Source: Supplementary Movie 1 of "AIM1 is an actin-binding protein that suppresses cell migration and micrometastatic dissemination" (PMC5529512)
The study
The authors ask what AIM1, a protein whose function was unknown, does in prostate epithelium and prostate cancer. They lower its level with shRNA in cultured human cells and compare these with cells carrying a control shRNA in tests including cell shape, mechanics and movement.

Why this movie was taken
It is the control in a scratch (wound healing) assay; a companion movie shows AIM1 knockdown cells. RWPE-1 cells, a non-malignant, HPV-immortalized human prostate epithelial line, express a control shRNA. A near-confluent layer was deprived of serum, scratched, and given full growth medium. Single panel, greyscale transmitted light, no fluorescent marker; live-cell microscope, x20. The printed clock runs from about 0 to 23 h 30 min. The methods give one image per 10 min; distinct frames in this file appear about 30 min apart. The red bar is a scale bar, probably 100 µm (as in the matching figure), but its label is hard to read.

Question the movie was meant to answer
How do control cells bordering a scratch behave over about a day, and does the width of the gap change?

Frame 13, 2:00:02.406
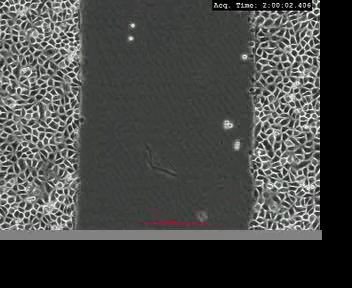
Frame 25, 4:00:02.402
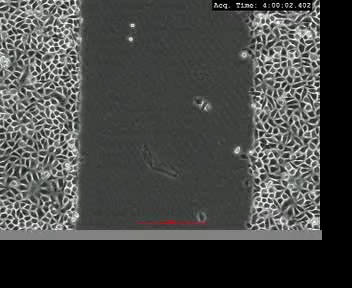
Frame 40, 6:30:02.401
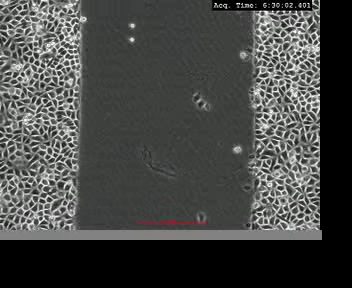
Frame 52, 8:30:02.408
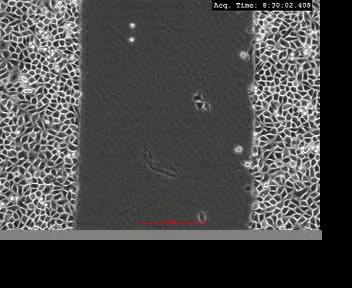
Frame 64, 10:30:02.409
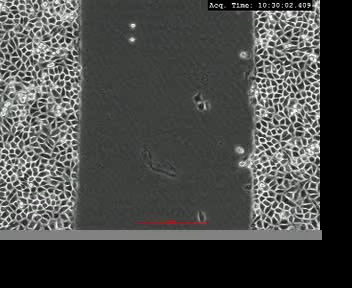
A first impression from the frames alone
A straight pale line marks both original borders for about 21 h and stays in place when cells cross it. Seen: from about 2:00 a thin, pale, nearly straight line runs along both margins. When border cells and clusters later lie beyond it (clearly from about 15:00, mostly on the right), stretches of the line remain straight beside and behind them. A lamella or advancing actin edge should deform with the cells that carry it. Inference: the line could be a fixed obstacle, such as a ridge of matrix or plastic left by the scratch, or a long-lived supracellular actomyosin cable. Either could explain why active cells stop at a sharp front, and an obstacle would mean that poor closure is not purely a property of control cells. A phase halo at a steep cell edge may contribute, and its absence from the first frame may only reflect a different focus.

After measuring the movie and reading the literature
A straight, lasting border on unhealed cell sheets
In one movie of scratched control prostate cells, both cut edges smooth within about two hours into a thin straight bright border that stays almost still for most of a day, even where cells later spill past it on one side; it may be the taut outer edge of the front-row cells, but a fixed ridge on the dish is not ruled out.

What would decide the cause, an actin stain, laser cutting, or a view of the bare dish, cannot be done from these files; the cause is therefore untested.

What is seen is solid. In the one control movie, a thin straight bright line runs along both margins. From 3 to 13.5 h it is present nearly all the time in 22 of 26 margin blocks, against none of 13 for the same test inside the sheet, and marks on the dish show little drift. Unbroken stretches reach 131-156 pixels versus about 36 by chance.

Two details of the first description change. The line is not exactly the original border: on the left it emerges from a ragged edge between 0.5 and 1.5 h, while the gap narrows by 5 pixels. The right margin shows this less cleanly. And its endurance differs by side. On the right it is kept in 10 of 10 crossed blocks at 19-24 h (null 1.5), though some cells counted as crossing merely lie in front. On the left it is kept in 3 of 3 crossed blocks, then 1 of 2, and by then only 6 of 11 uncrossed blocks keep it.

I lean towards the smooth outer edge of flattened front-row cells, perhaps held by an actin cable. The line emerges after wounding, has the bright-dark-bright profile of the cells themselves, shifts by 2-4 pixels in about a dozen short episodes, and wobbles more than a static dish mark. Several measurements count against me. Persistence beside crossing cells is what a fixed ridge would do; some shifts may be cells in front of the line; and the memory of the wobble, which I first took as a sign of motion, is even longer for a static mark. I put a cell-borne edge at 55%, a fixed ridge at 25%, a plain halo at 15-20%.

The knockdown movie shows no lasting line, but it is one field from another scratch, so the contrast cannot be assigned to AIM1. The paper's single-cell data show more phospho-myosin after knockdown, which does not favour a simple cable story.

The paper reports minimal control motility and draws dashed lines over these borders; it does not mention the line. The nearest opened work shows smooth, high-contrast, actin-cabled edges in keratinocyte sheets, and another shows that cables do not advance flat edges. What remains new is modest: one long-lived straight border in a scratched RWPE-1 control sheet, and a caution that slow closure there may not be a matter of cell motility alone.

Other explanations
1) Fixed ridge of matrix or plastic from the scratch (about 25%, raised after the recheck). For: immobile to about 1 px, straight, persists in 10 of 10 crossed right blocks at 19-24 h. Against: emerges after 0.5 h on the left, slightly inside the first gap, patchy later on the left (6 of 11 uncrossed blocks), never seen bare without cells behind it (visual). Early emergence could partly be focus.
2) Phase halo on an otherwise ordinary resting edge (about 15-20%). For: brightness decays outward over about 6 px; any cell edge has a rim. Against: a halo does not straighten an edge; sh-AIM1 edges stay irregular.
3) Compression or repeated frames (under 5%): images repeat within each 30 min, but the line holds over about 45 distinct images.
4) Poor adhesion of the gap surface as the cause of arrest, compatible with 1 or a cable: a few cells in the gap stay round or hardly move for about 20 h, while others spread.

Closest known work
Nearest, opened: PMC4309897, HaCaT sheets round non-adherent gaps: smooth strong-contrast edge, F-actin cables stained, closure fails above about 150 µm. Same: bright smooth edge and a wide gap that does not close. Different: patterned closed gaps, stained, other cell type. 
Opened: PMC4510701, cable and crawling coexist at gap edges; the cable is ineffective on flat edges. Different: flat edges there crawl forward. 
Abstracts only: PMC13404738 (large gaps with little edge undulation, which close); PMC12731330 (matrix damage as a limit of scratch assays). 
Left as new: only that a straight border can last about a day on a scratched RWPE-1 control sheet, in one movie. No paper describing this in RWPE-1 was found (limited search).

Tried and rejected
Wobble memory as evidence of motion: withdrawn, the static mark has a higher 30-min correlation (0.78; 2 h 0.33). Left-side loss on crossing as evidence against a ridge: weakened, only 2-3 crossed blocks, and 3 of 3 kept at 14-19 h. Outermost-ridge crossing scores were biased to the crossing cells; nearest-ridge test used instead. Edge segmentations failed or were contaminated in a check (right), a check (sh-AIM1 and right roughness) and a check (right). Registration of the first frame on the dish mark is unsafe.

